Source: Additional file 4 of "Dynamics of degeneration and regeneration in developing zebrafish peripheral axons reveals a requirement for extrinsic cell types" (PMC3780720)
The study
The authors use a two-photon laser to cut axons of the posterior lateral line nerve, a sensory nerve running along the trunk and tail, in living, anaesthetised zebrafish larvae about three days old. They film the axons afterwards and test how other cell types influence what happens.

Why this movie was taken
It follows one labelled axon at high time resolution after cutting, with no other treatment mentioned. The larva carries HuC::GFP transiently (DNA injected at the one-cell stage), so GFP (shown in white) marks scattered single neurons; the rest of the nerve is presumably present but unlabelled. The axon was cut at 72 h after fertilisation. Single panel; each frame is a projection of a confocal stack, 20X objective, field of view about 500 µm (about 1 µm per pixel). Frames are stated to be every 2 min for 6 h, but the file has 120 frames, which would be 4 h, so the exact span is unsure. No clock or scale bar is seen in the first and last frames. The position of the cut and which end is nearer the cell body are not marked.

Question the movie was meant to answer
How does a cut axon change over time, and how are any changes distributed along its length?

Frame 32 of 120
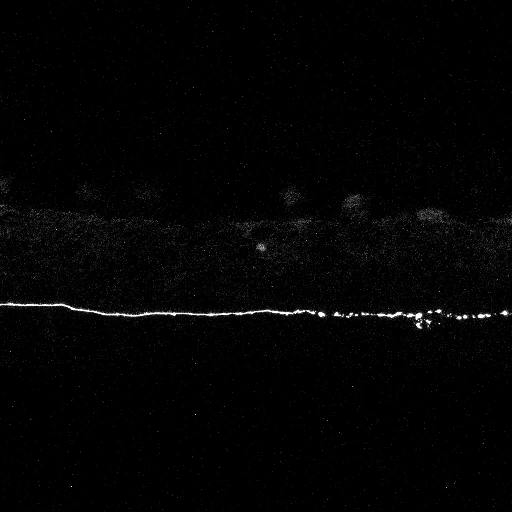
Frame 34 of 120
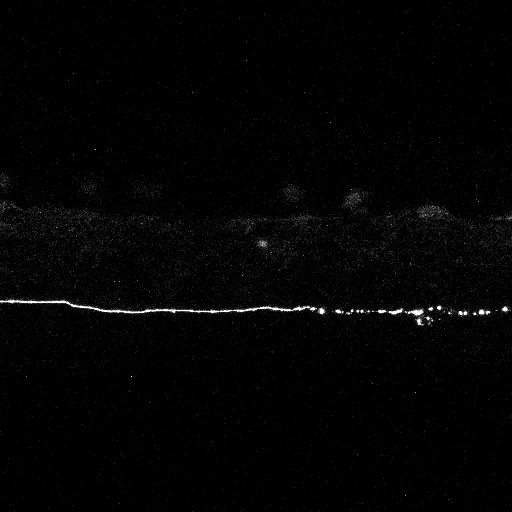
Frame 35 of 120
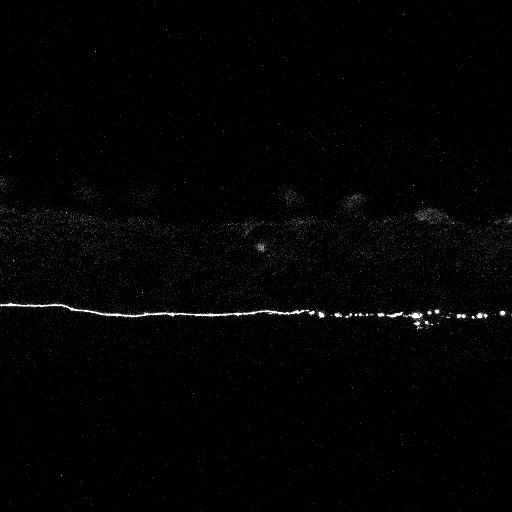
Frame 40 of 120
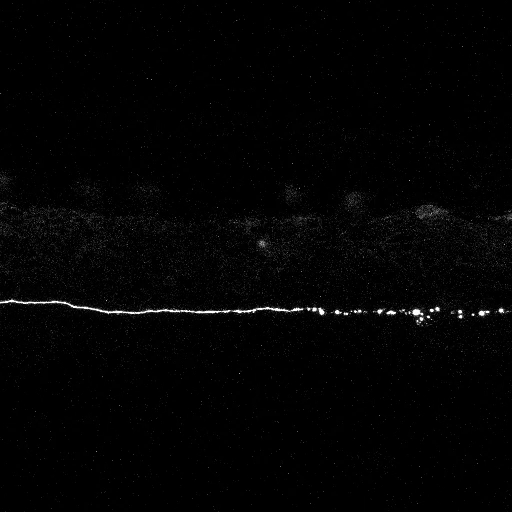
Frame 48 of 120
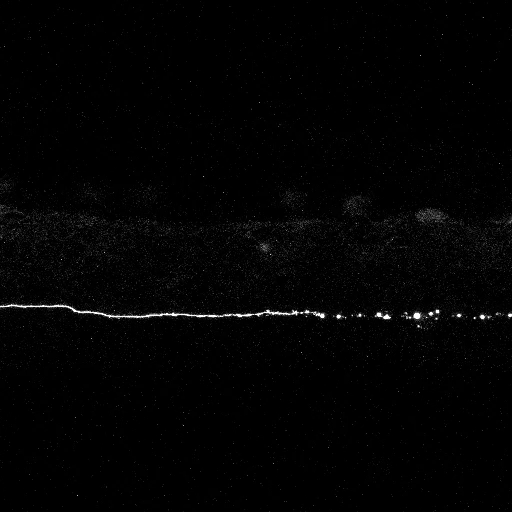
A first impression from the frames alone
One axon holds a sharp, nearly stationary border between fragmented and intact shaft for about 29 frames. GFP is continuous across this site through frame 29. Then about 190 µm on the arbor side beads within a step or two, while about 310 µm stays continuous. The border retreats only about 30 µm until frame 59. A travelling wave fast enough to cross 190 µm in one step should not stall, and a purely global clock should not leave half the axon intact for 1 to 1.5 h. Inference: the axon may be divided into compartments with separate thresholds, through local NAD+ or NMNAT2, mitochondria, calcium control, or a resealed plug at the border. One axon in one larva, with the cut out of view, so a graded distal-to-proximal clock or a local injury effect remains possible.

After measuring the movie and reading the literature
A cut axon crumbles in two separate steps
After being cut, one zebrafish sensory axon crumbled in its outer part, paused for about 27 to 29 frames with most of the rest still continuous, and then the remainder crumbled almost at once; the authors already describe this stop-and-go pattern in another axon as 'saltatory'.

Limits first. This is 1 of 1 axon; no other movie opened can test recurrence, and no marker shows a cause.

A severed axon can stay whole for hours and then fall apart. The question is whether it does so as one piece. Here it does not. The shaft is continuous to frame 29. Within one to two frames about 190 µm on the arbor side breaks, while the rest stays continuous. The edge creeps about 28 µm from x 319 by frame 51. At frames 60-62 the remaining ~290 µm breaks together, with no direction resolved. The hold is 27-29 frames: 58 min at the stated interval, 87 min if the file spans 6 h. Drift or splicing cannot explain it, because both states share the same frames.

Two equal axons are unlikely: a simulated second axon would have been obvious despite saturation. A dim or end-to-end neurite is not excluded. The border lies on the brightest non-arbor spot of the shaft, but that spot's excess faded before the break, so it is weak evidence for a special site.

The argument against one steady wave and one global clock holds. The compartment idea does not follow. Weak varicosities appear 35-160 µm past the border with the first break. The step is 118-158, against at most 25 at 13 fake breakpoints before it, and a control stretch that dims similarly shows little change. Further left it is marginal or absent. During the hold these beads keep shifting, giving equally large or larger scores at fake breakpoints, and a few earlier frames resemble the later pattern; so this is a changing state and not a frozen one. A graded threshold fits better than a sealed wall, but a partial barrier or a steep difference in local timing would look alike. NAD+, calcium and mitochondria are untested.

The pattern itself is in the source paper. It reports distal before proximal in n=6, calls the within-segment pattern 'saltatory', and shows in Additional file 5B a sharp-edged hold of about 20 min with rapid completion; 5A is synchronous. Figures 1-3 do not treat this border. Sharp boundaries on single axons are known in mouse nerve, with a front of at least 24 mm/h, and mixed starting points in cortex. Additional file 1 has 20-min steps and Additional file 2 ends before fragmentation.

What is left as new is small: a longer hold, and a weak beading zone of limited reach, in one axon. Unsaturated filming of many single axons with a calcium sensor would settle it.

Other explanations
1) Fixed compartments or a sealed plug at x about 320: about 10%. For: a bright, slightly kinked spot lies at the border from frame 1. Against: weak beading starts up to about 160 µm past it with the first break, and the edge creeps 28 µm; a leaky or partial barrier is not excluded. 2) Two axons meeting or overlapping: about 5%. For: local brightness 1.2x, a small lateral step, untidy double rows of fragments at x 290-320, and the left side 8% dimmer than the right at frame 28 (739 vs 802). Against: no brightness or width step fitting a second equal axon; a simulated doubling gives about 1205-1340 and 3.2-3.6 px against about 740-820 and 2.1-2.5 px measured. A dim or end-to-end second axon is not excluded. 3) Laser lesion at the border: under 3%; no gap or die-back there for 29 frames. 4) Splice, focus or drift artefact: under 2%; both states are in the same frames, fixed in tissue. 5) Steep spatial difference in a cell-autonomous clock, without any signal travelling: cannot be separated from the best explanation here. 6) Single constant-speed wave, or a single clock for the whole length: do not fit the 29-frame gap.

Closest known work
Nearest: PMC3780720 (source, opened), same nerve, same sharp-edged hold followed by rapid completion, with beading ahead of the edge in 5B; here the hold is longer (58-87 vs about 20 min) and the first block larger. PMC549193 (Beirowski 2005, opened): sharp boundary between intact and fragmented parts of single mouse axons, front estimated at >=24 mm/h; fixed time points, so no stationary border was followed. PMC7677840 (opened): cortical axons start fragmenting at the near end, far end, middle, both ends or everywhere; no stall in passages read. PMC7957880 (review, opened): zebrafish trigeminal axons described as fragmenting simultaneously. PMC7508847 (opened): calcium-rich spheroids precede catastrophic breakage in culture. PMC11581001 (preprint, opened): calcium-positive spheroids before and during fragmentation in the same nerve; no border in passages read. Left as new: only the long hold and the limited extent of the weak beading zone, in one axon.

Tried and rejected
Two equal overlapping axons, by brightness and width against a simulated doubling (rejected; a dim one is not). Duplicated frames and drift (none that matters). Direction of the second step (none resolvable). Beading step left of x 160: marginal at 100-160, absent at 35-100, though faint lines are visible there. A first held-out test used only 3 fake breakpoints and its projection score was noisy, with fake steps up to 1.21; replaced by 26 fake breakpoints. Hold-period varicosities do not predict final fragments (r 0.14-0.20, against 0.17-0.18 for the pre-break pattern). Swelling as cause of the border: not supported, since its excess fell before breakage. A first zoom missed the axon and was redone. Tests that could not be run: recurrence in other 2-min movies, calcium or mitochondrial imaging, cut position, unsaturated data.

